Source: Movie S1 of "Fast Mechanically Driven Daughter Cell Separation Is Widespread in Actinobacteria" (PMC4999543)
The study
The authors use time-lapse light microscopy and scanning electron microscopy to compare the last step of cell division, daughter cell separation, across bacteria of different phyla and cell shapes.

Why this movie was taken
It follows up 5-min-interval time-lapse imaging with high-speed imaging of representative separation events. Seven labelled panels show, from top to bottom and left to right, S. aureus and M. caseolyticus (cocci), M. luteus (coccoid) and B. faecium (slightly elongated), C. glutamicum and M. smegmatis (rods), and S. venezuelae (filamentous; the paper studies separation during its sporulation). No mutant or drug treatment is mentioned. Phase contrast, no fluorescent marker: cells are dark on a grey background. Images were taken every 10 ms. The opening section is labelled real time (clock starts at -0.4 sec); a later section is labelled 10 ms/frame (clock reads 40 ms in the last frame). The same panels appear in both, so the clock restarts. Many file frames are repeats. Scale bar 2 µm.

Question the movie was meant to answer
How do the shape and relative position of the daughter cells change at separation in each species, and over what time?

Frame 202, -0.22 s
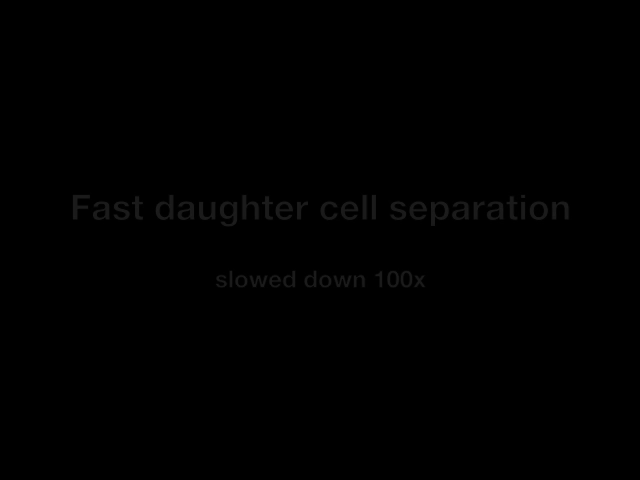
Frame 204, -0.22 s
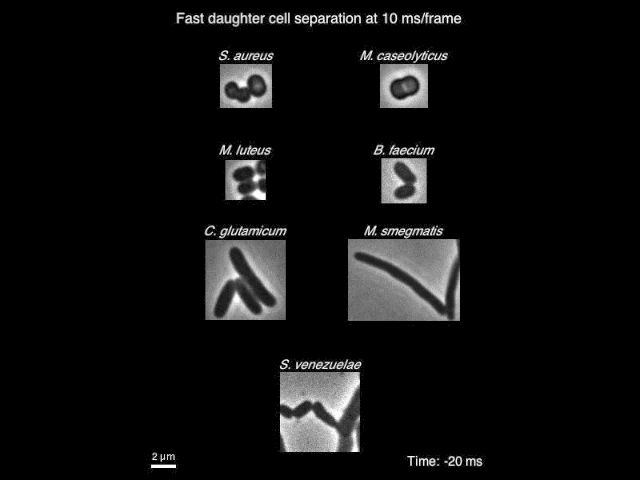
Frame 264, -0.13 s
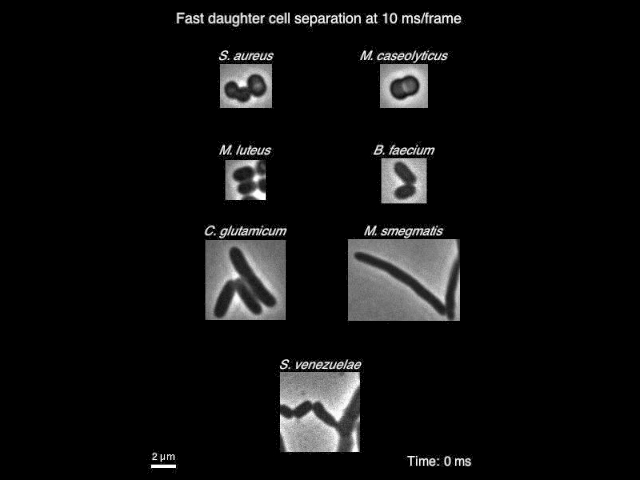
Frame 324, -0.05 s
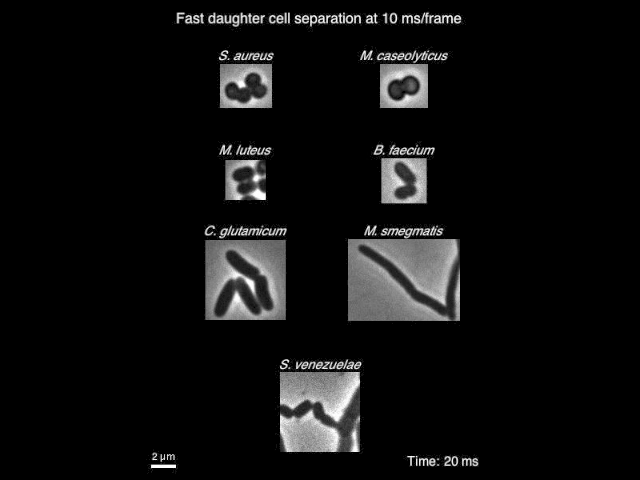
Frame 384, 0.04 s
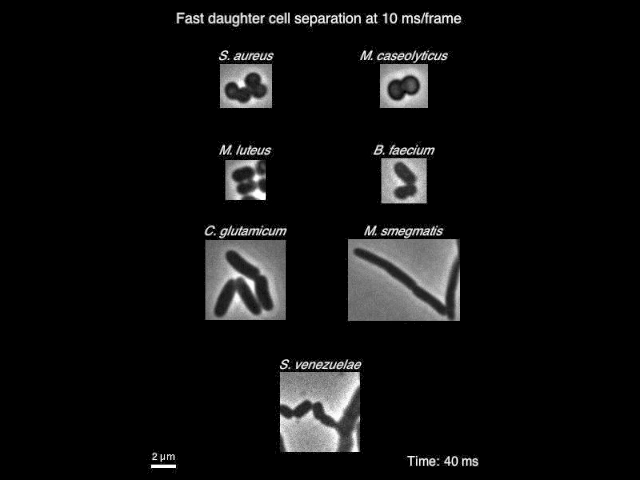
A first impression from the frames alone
Two M. luteus ovals open together and late, as if one event spans both. Seen: both ovals look unchanged at 10 ms, then both lengthen slightly by 20 ms and keep lengthening to 40 ms while the gap between them brightens. Inference: if each oval is a sister pair in a tetrad, both pairs are parting in the same few tens of milliseconds. That could mean a crack passing from one sister pair to the other through shared outer wall, or one failure shifting load onto the other. Independent breaks would coincide this closely only rarely. By contrast, only one cell of the B. faecium V breaks here. The shifts are below optical resolution, and alignment could move the onset by one frame.

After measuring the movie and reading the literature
Two touching bacterial cells shift together while separating
In the only high-speed clip of Micrococcus luteus (1 of 1 event), two touching oval cells move together and at nearly the same pace; the upper one clearly gets longer, but whether the lower one also splits or is only carried along cannot be told.

What cannot be tested comes first. There is one Micrococcus luteus event, with no septal marker and 10 ms steps. The proposed cause, a crack or load passing from one sister pair to the next, needs labelled septa and many events. Neither exists here.

The joint motion is seen. Both left ends are still before the event. By 20 ms the upper has moved 0.51 px and the lower 0.42, against an edge noise of 0.04, and they level off near 1.2 and 0.95 px, roughly 95 and 75 nm. The lower may start one frame sooner, so exact coincidence is not established. The change recurs in the real-time section, while a neighbour stays unchanged. Four other species already jump at 10 ms, so this event is later and more gradual within the authors' choice of zero, as their text says.

Two details differ from the first description. The gap does not simply widen: a closed interstice brightens while the left notch darkens. And only the upper oval, 1 of 2, demonstrably lengthens, about 5%, with its right end nearly fixed. The lower oval fades on its right into a grey contact with no usable edge.

Is the lower oval splitting, or carried? The tests disagree. Its trimmed outline at the plateau is close to a carried rigid body (0.125 px; synthetic carried 0.10-0.11, two breaks 0.22-0.29). But at 40 ms the same outline is as non-rigid as the upper's (0.188 and 0.191), and its full outline (0.36-0.41) lies above every carried simulation and within or near the two-break ones. Squeezing without a break was not simulated. I lean only slightly to one upper break carrying its neighbour (40%), over two coupled openings (33%) or one older plane across both ovals (13%). The last would resemble Deinococcus tetrads falling into diads.

The source paper prints this event as Fig. S1C with one arrow at the lower oval. Set beside the upper oval's measured change of shape, that arrow is a further reason not to dismiss two openings. The paper does not comment on the joint movement. It does report chain-reaction snapping along Streptomyces hyphae, possibly from built-up tension, so coupled separation is a known idea there. What is left as new is small: one coccal event in which two neighbouring ovals move together, cause unknown. Imaging labelled M. luteus tetrads at 1 ms would settle it.

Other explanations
1. Both ovals are sister pairs and both junctions open in one event (about 33%). FOR: full lower outline matches the synthetic two-break level; four free arcs fit best (BIC -110 against -69); top, centre and bottom brightening lie near x=245. AGAINST: the plateau value of the trimmed outline; the misfit is concentrated at the blurred contact; a first synthetic test did not recover the true model by BIC; squeezing of the lower oval without a break was not simulated.
2. One older septal plane parts the left pair from the right pair (about 13%). FOR: second-best fit with 6 parameters. AGAINST: leaves 0.24 px; a left notch between the ovals existed before the event.
3. Only the lower oval splits and the upper is tilted or deformed (about 10%). FOR: the arrow. AGAINST: with the upper carried rigidly the synthetic upper residual is 0.12, measured 0.35-0.40. Tilt cannot be excluded.
4. Artefact of drift, focus, alignment or codec (about 2%). AGAINST: flat before, neighbour static, seen in both sections and Fig. S1C. About 2% is left for anything else.

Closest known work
NEAREST, PMC4999543 (source, opened): same clip and same few-tens-of-ms course; its S. venezuelae chain reaction is the same general idea, one break loading the next, in a hypha at 5-min intervals. Left as new: only that two neighbouring M. luteus ovals move in one event, 1 of 1, cause unknown.
PMC6707255 (opened): D. radiodurans tetrads fall into diads along the older septum, and the two cells of a diad are frequently asynchronous. Geometry of rival 2; another species; no millisecond imaging in the passages read.
PMC4557339 (opened): S. aureus splits in under 2 ms, n=10; no coupling between cells in the passages read.
PMC12203958 (opened): review of cocci; tetrads described, no coupled separation in the passages read.
PMC4864021 (S. aureus crack propagation): not in the open collection, unchecked; it could bear on this.
Searches in checks returned no title or opening on coupled separation in M. luteus.

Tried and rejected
Rejected as decisive: BIC ranking of eight rigid groupings, because the first synthetic test did not recover the truth; and my own trimming argument for a rigid lower oval, because equal trimming of the upper gave the same residual at 40 ms. New synthetic tests with contacts and with a grey body beside the lower oval gave mixed answers: full outline nearer two breaks, trimmed plateau nearer one. They are idealised shapes. The B. faecium control separated the splitting cell (0.73 rigid, 0.40 split) from the intact one (0.126, 0.118), but its noise estimate was inflated (0.28-0.34 px) and one control event is few. Short-axis widths failed where ovals touch. A tile count in Movie S2 was too crude to time snaps. Comparing the delay with chance needs many events and could not be run.

